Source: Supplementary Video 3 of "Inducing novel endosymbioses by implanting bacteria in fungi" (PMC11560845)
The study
The authors use a hollow, sharpened microscope probe (FluidFM) to inject bacteria into germlings of the filamentous fungus Rhizopus microsporus, then follow both partners by live microscopy, spore sorting and laboratory evolution. They compare E. coli with Mycetohabitans rhizoxinica, a bacterium that lives in the cytosol of certain strains of this fungus.

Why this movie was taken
It belongs to the basic description of the natural pairing, M. rhizoxinica inside strain EH, its natural host strain, and was taken with a short frame interval to follow bacterial motion finely. Grey is the bright-field image, showing the hyphae and their contents; yellow is cytosolic GFP made by the bacteria, in a single z-section, so bacteria may leave or enter focus. One panel. No drug treatment is stated. The caption does not say whether the bacteria in this hypha were injected, and it does not identify the large textured area at the right. Frames are 2.8 s apart, 300 frames, about 14 min; printed clock is hh:mm:ss. Scale bar 10 µm.

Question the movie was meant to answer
Do the bacteria move within the hypha, and if so how, relative to the surrounding cytoplasm?

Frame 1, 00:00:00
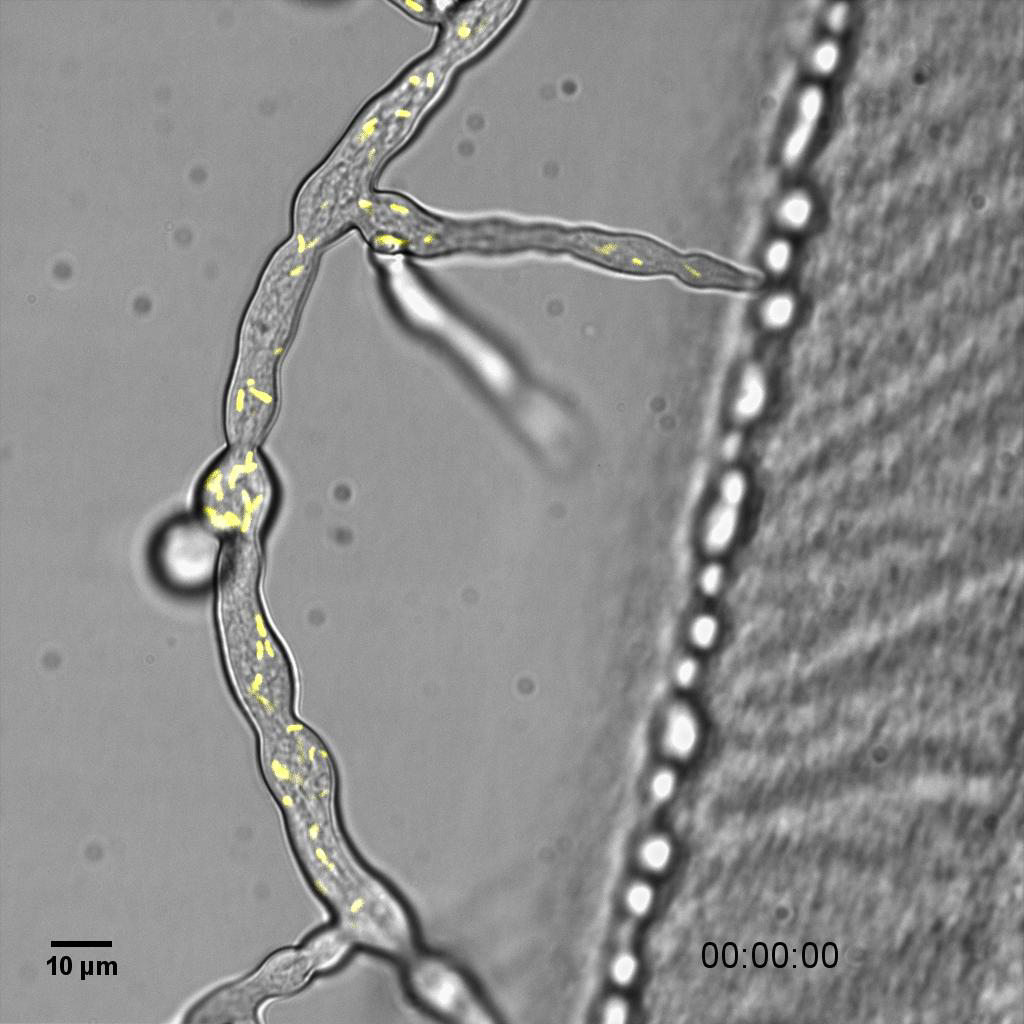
The system is a living hypha of *Rhizopus microsporus* carrying *Mycetohabitans rhizoxinica* in its cytosol. Fungi of this group build largely aseptate hyphae, so trunk and branches probably share one continuous cytoplasm. In such hyphae, turgor and wall expansion at the tips draw cytoplasm forward, while motors on microtubules and actin carry organelles. Bacteria living there gain nutrients and a route into new branches and, in this symbiosis, into spores. The movie asks what moves them: bulk flow should carry bacteria and neighbouring granules together, whereas self-propulsion or attachment to fungal motors should make them move relative to the granules. Confined jiggling would suggest mostly diffusion.

At the start, the fungus looks intact, with smooth walls and granular cytoplasm filling the hypha. Cytosolic GFP marks separate rods, about 2–3 µm long, in a tube roughly 6–10 µm wide, leaving room to pass one another. They are scattered at low density along the trunk but crowded in one round swelling, possibly the original spore body or a place where flow slows. Several occupy the base of the side branch and a few lie farther along it, so bacteria have already entered this branch. Fainter rods may lie partly out of focus. A single frame cannot show whether anything is moving.

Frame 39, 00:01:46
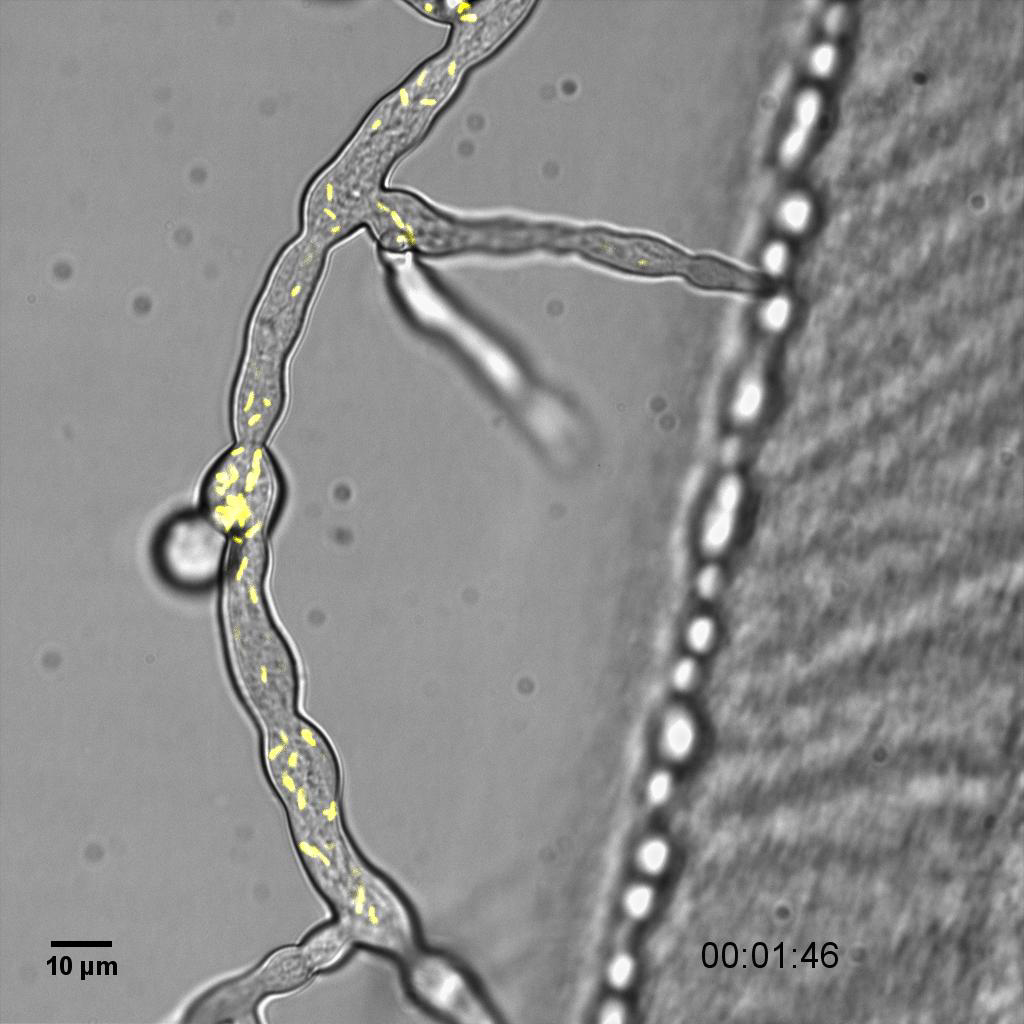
The bacteria are mobile on a timescale of seconds to tens of seconds, and they do not all move one way. Between the swelling and the side branch, a loose group of GFP-marked rods creeps from about 9 to 14 µm beyond the swelling during the first minute, then returns some 8 µm within about 20 s, at roughly 0.4–0.5 µm/s. Meanwhile rods nearer the junction creep the other way, from about 35 to 28 µm. Below the swelling, neighbours likewise creep in opposite directions. One stream cannot carry all of them. The cytoplasmic granules in the upper trunk barely shift, by less than about 0.3 µm between successive images, so the quicker return moves through the cytoplasm rather than with it. Pulling by fungal motors would fit; slow drift may contribute to the creep.

Within the swelling, most rods stay and pack into a tighter cluster toward the lower exit, with several now in the neck below. Division is too slow to explain this; local retention, rearrangement or focus could. Rods in the distal side branch barely advance and fade nearly in place, probably out of focus. The branch tip shows no clear extension.

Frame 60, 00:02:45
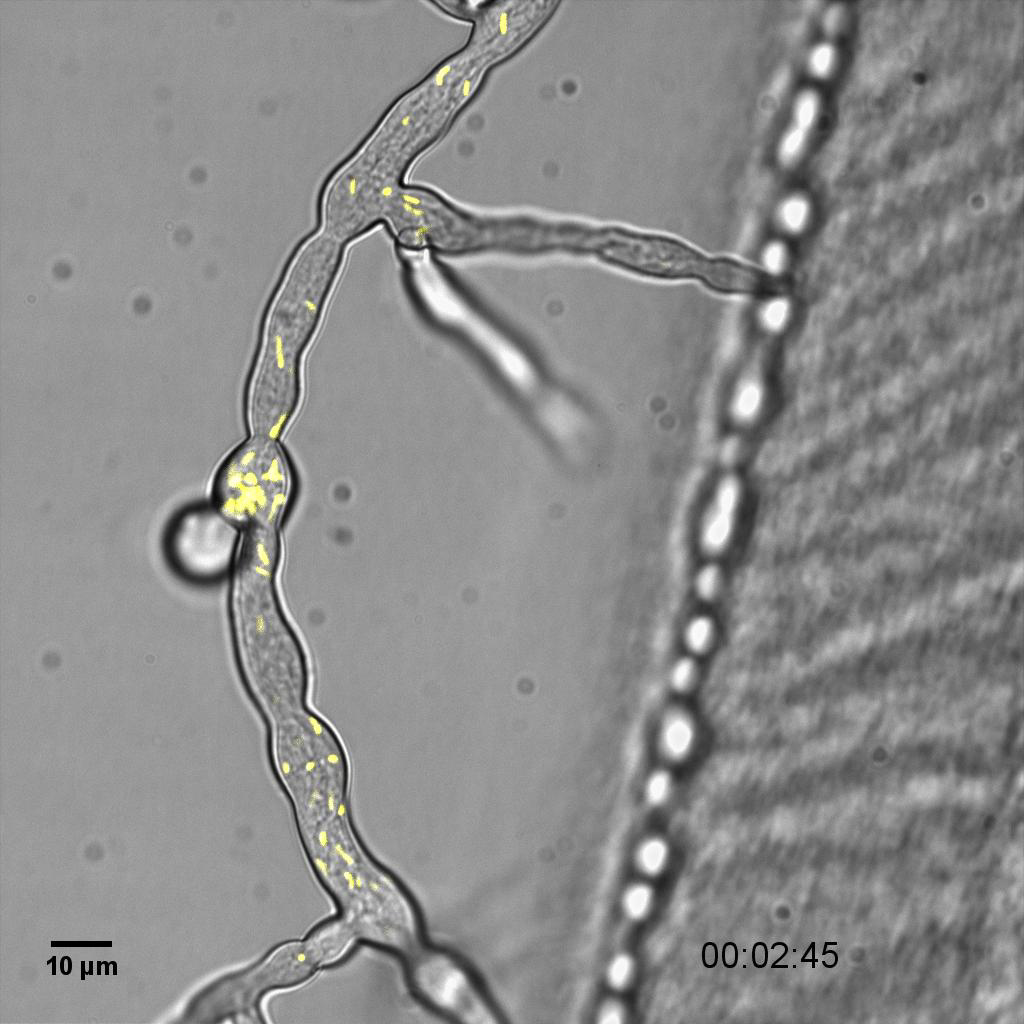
One bacterium now runs through a cytoplasm that is not streaming. Rods in the trunk above the swelling creep toward it until about 02:14. Then a long rod, waiting in the upper neck, leaves between 02:23 and 02:31 and moves about 10 µm outward, covering roughly 5 µm in its first 2.8 s (about 2 µm/s). It slows and thereafter only creeps. A rod ahead shifts the same way by about half as much and stops. The granules along this stretch hardly shift during the run, so bulk flow cannot have carried the rod. A burst of pulling by a fungal motor would explain the sudden start, speed and stop; self-propulsion is not excluded. A darker patch beside the rods stays fixed relative to the walls. Bacteria just below the swelling show no matching movement.

The swelling stays crowded as its cluster loosens and rearranges, so the earlier tightening was temporary. Rods at the side-branch base persist; in the distal branch one faint rod keeps its place while others have faded. The upper hypha itself shifts about 3 µm sideways, so wall-relative motion is what counts.

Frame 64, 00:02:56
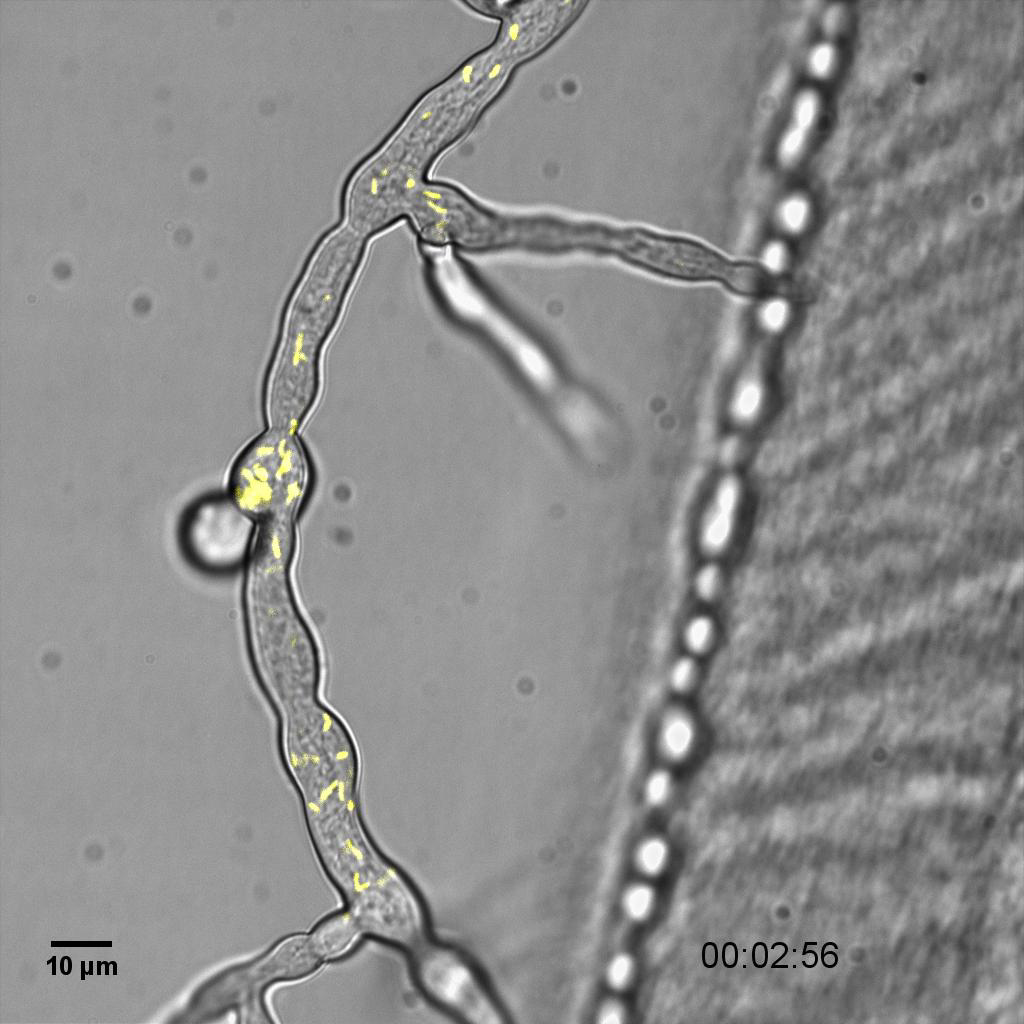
The run above the swelling is over: most *M. rhizoxinica* now stay put relative to the hyphal wall, though the host itself is swept sideways. The trunk moves about 3–4 µm near the side branch but less than 2 µm at the lower fork. The side branch is carried along, so its tip's advance toward the textured area is not growth. Drift of the medium or pushing from hyphae out of view could cause this.

The long rod keeps its place beside the darker patch, and the branch-base and most lower-trunk rods likewise travel with the hypha. So do the granules, as in cytoplasm that is not flowing. Bending of the host therefore does not visibly pump its contents. Individual cells still move: several lower rods rotate, the upper-neck rod creeps about 1 µm toward the swelling, and near the top two rods shift roughly 2–4 µm in opposite directions. If those are the same cells, each is being moved separately, by fungal transport or by diffusion. The swelling's cluster persists along its lower side, suggesting retention there.

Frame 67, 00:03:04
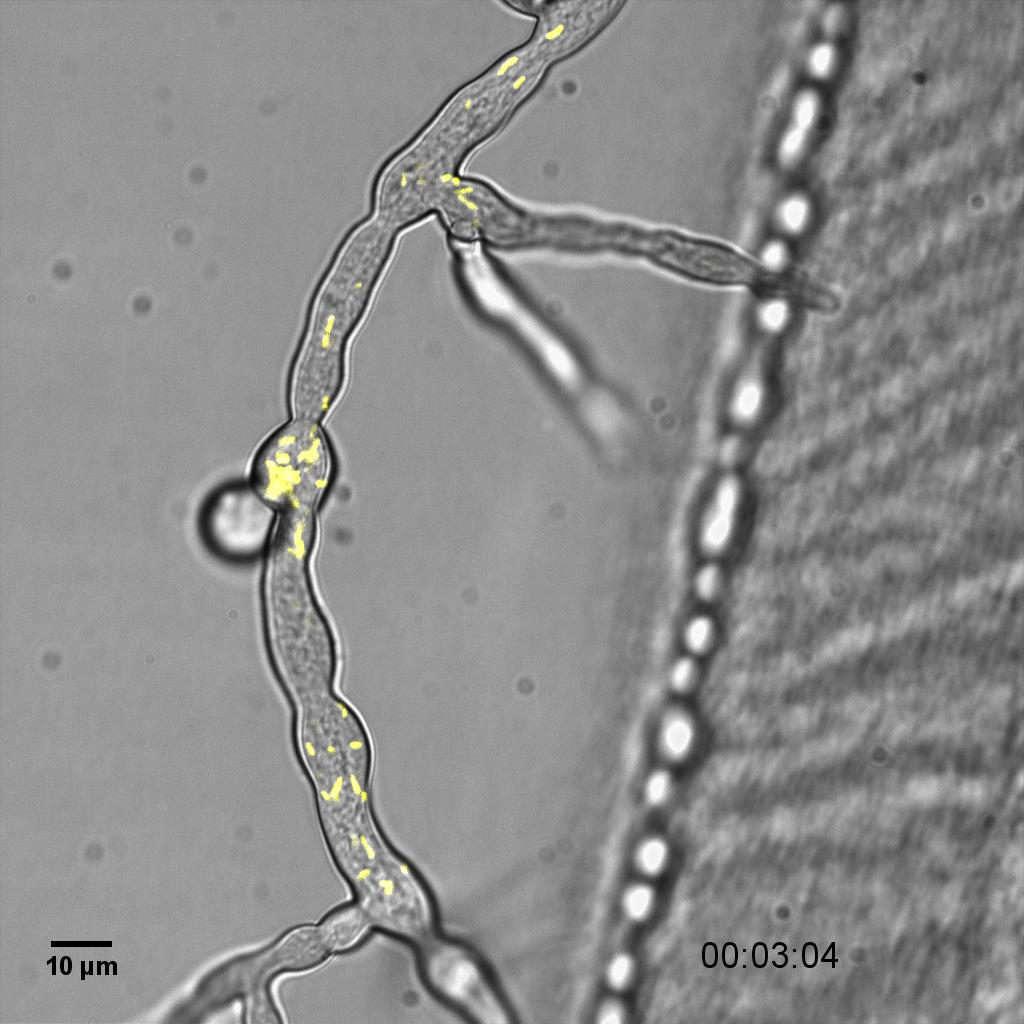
The cytoplasm between the swelling and the side branch stays at rest against the wall, while the whole host is carried faster than its bacteria move inside it. In 8 s the trunk is displaced about 5 µm near the side branch but only about 2 µm at the lower fork. Most *M. rhizoxinica* and the granules are carried with the wall. The side-branch tip, now overlapping the textured area, is carried too, not growing.

Measured against the wall, the upper-neck rod reverses its earlier creep and leaves the neck by about 2–3 µm. The long rod and a small GFP spot ahead of it shift only about 1–1.5 µm the same way. The granules around them show no such shift, so a shared direction here need not mean flow; small separate pulls or the bending of the hypha could explain it.

Near the top, one of a pair seems to move about 3 µm toward the side branch while its neighbour barely moves, again pointing to movement cell by cell. Lower-trunk rods mainly reorient, and the swelling retains its cluster.

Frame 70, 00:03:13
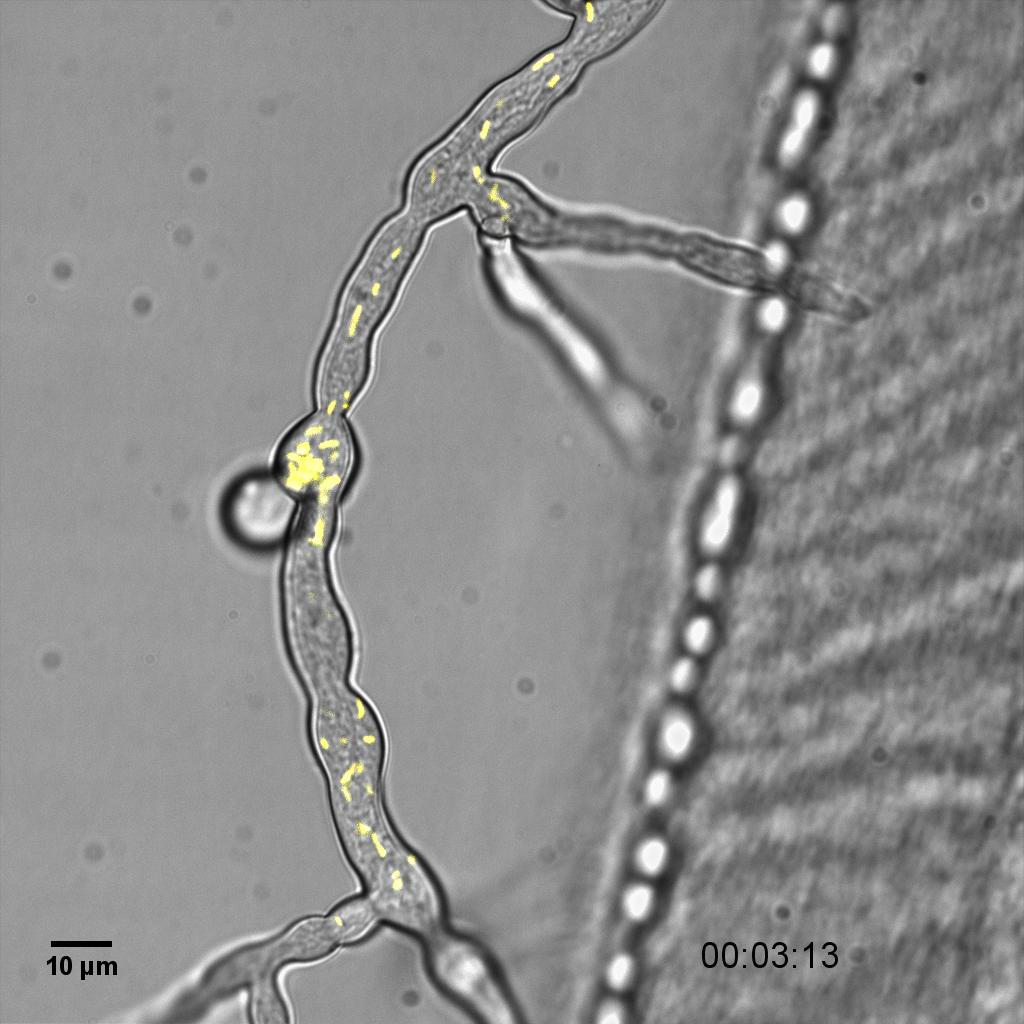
Between the swelling and the upper hypha, some *M. rhizoxinica* are now travelling quickly away from the swelling while neighbours stay put. Corrected for the host's continued displacement (about 5 µm at the side branch, 1–2 µm at the lower fork), one rod crosses the side-branch junction and continues up the main hypha, covering about 6 µm in under 6 s, roughly 1 µm/s. The branch-base rods beside it stay and mainly reorient. A second rod comes into view beside the long rod, and two then lie ahead of it. If one passed it, it did so at about 2 µm/s, though focus changes could mimic this.

The granules in the same stretch do not stream with these rods, so they move through the cytoplasm, not with it. In fungi generally, dynein and kinesin-3 carry endosomes both ways along microtubules (PMC4148197); attachment to such motors would give fast runs beside still neighbours. Self-propulsion is less likely for crawling, since the pili of this bacterium lack the twitching motor (PMC3102044), but it is not excluded.

At the lower fork, a rod appears in the narrow side branch, so it entered from the trunk or from another focal plane. The swelling's cluster persists.

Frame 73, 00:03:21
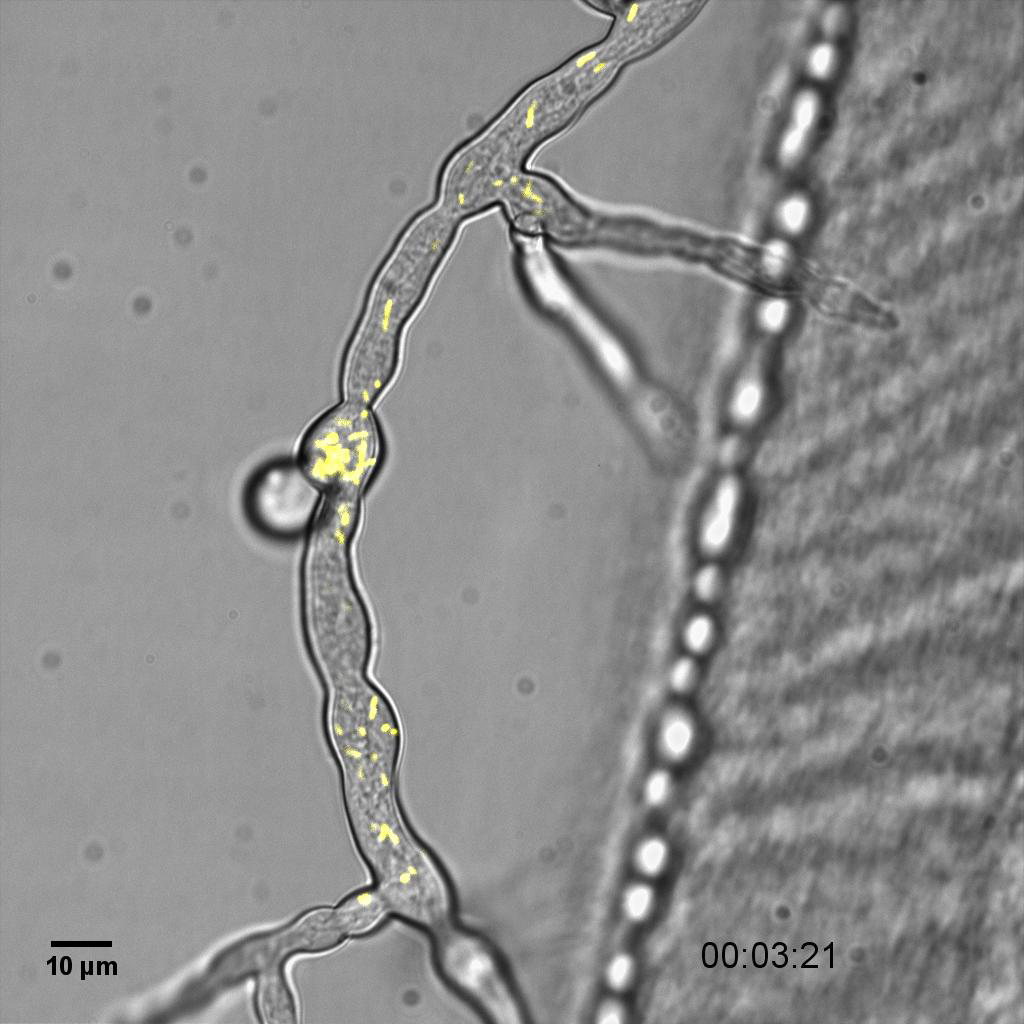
Transport of *M. rhizoxinica* remains patchy and brief. With the host's own displacement subtracted (about 5 µm at the side branch, under 2 µm at the lower fork), a rod in the main hypha beyond the side branch moves about 2–3 µm farther away from the swelling in the first 3 s, then stops. The long rod stays within about 1 µm of its place. One of the two rods ahead of it is lost from view and the other dims, while a small rod appears just inside the junction. Positions about 7 µm apart in successive images would suit one cell running steadily at about 2–3 µm/s, although a focus change is possible.

At the lower fork, the rod in the narrow branch moves back about 4 µm to the trunk, mostly within one 2.8 s step, so bacteria can also leave branches. Its trunk neighbours mainly reorient, so the pull acts on one cell, as a fungal motor would. Granules in the trunk show no matching flow. The swelling keeps its cluster, now spread more widely across its lower half. The side-branch tip is still only carried along.

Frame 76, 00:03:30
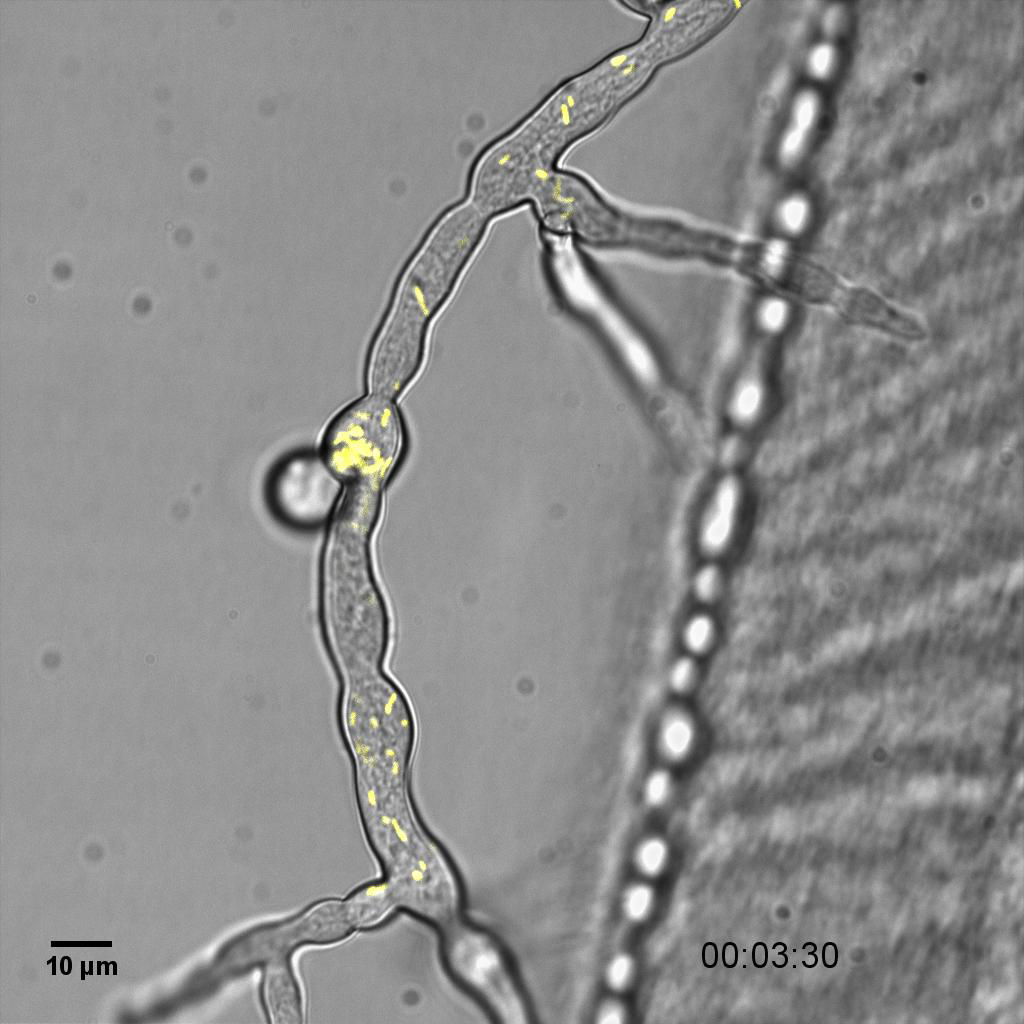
The hypha's bacteria continue their uneven transport, with no shared stream. Once the host's displacement is subtracted (about 5 µm at the side branch, 2 µm at the lower fork), a small rod inside the side-branch junction moves about 2–3 µm farther up the main hypha within one 2.8 s step, roughly 1 µm/s, then is lost from view. A rod beside it keeps its place, and other signal shifts about 2 µm at most toward the branch mouth.

The long rod turns by several tens of degrees between 03:24 and 03:27 while advancing only 1–1.5 µm away from the swelling. Its outer end lies against the darker patch, so this patch may be an obstacle on which the rod pivots as it is pulled. The granules around it do not move along the tube, so shear from flow is unlikely. Upper-neck rods instead creep about 1 µm toward the swelling.

Rods in the lower neck fade almost in place, so they have probably left focus rather than streamed away. The swelling keeps its cluster. Lower-trunk cells mostly reorient, and the rod at the narrow branch's mouth stays there, so its earlier return has stopped.

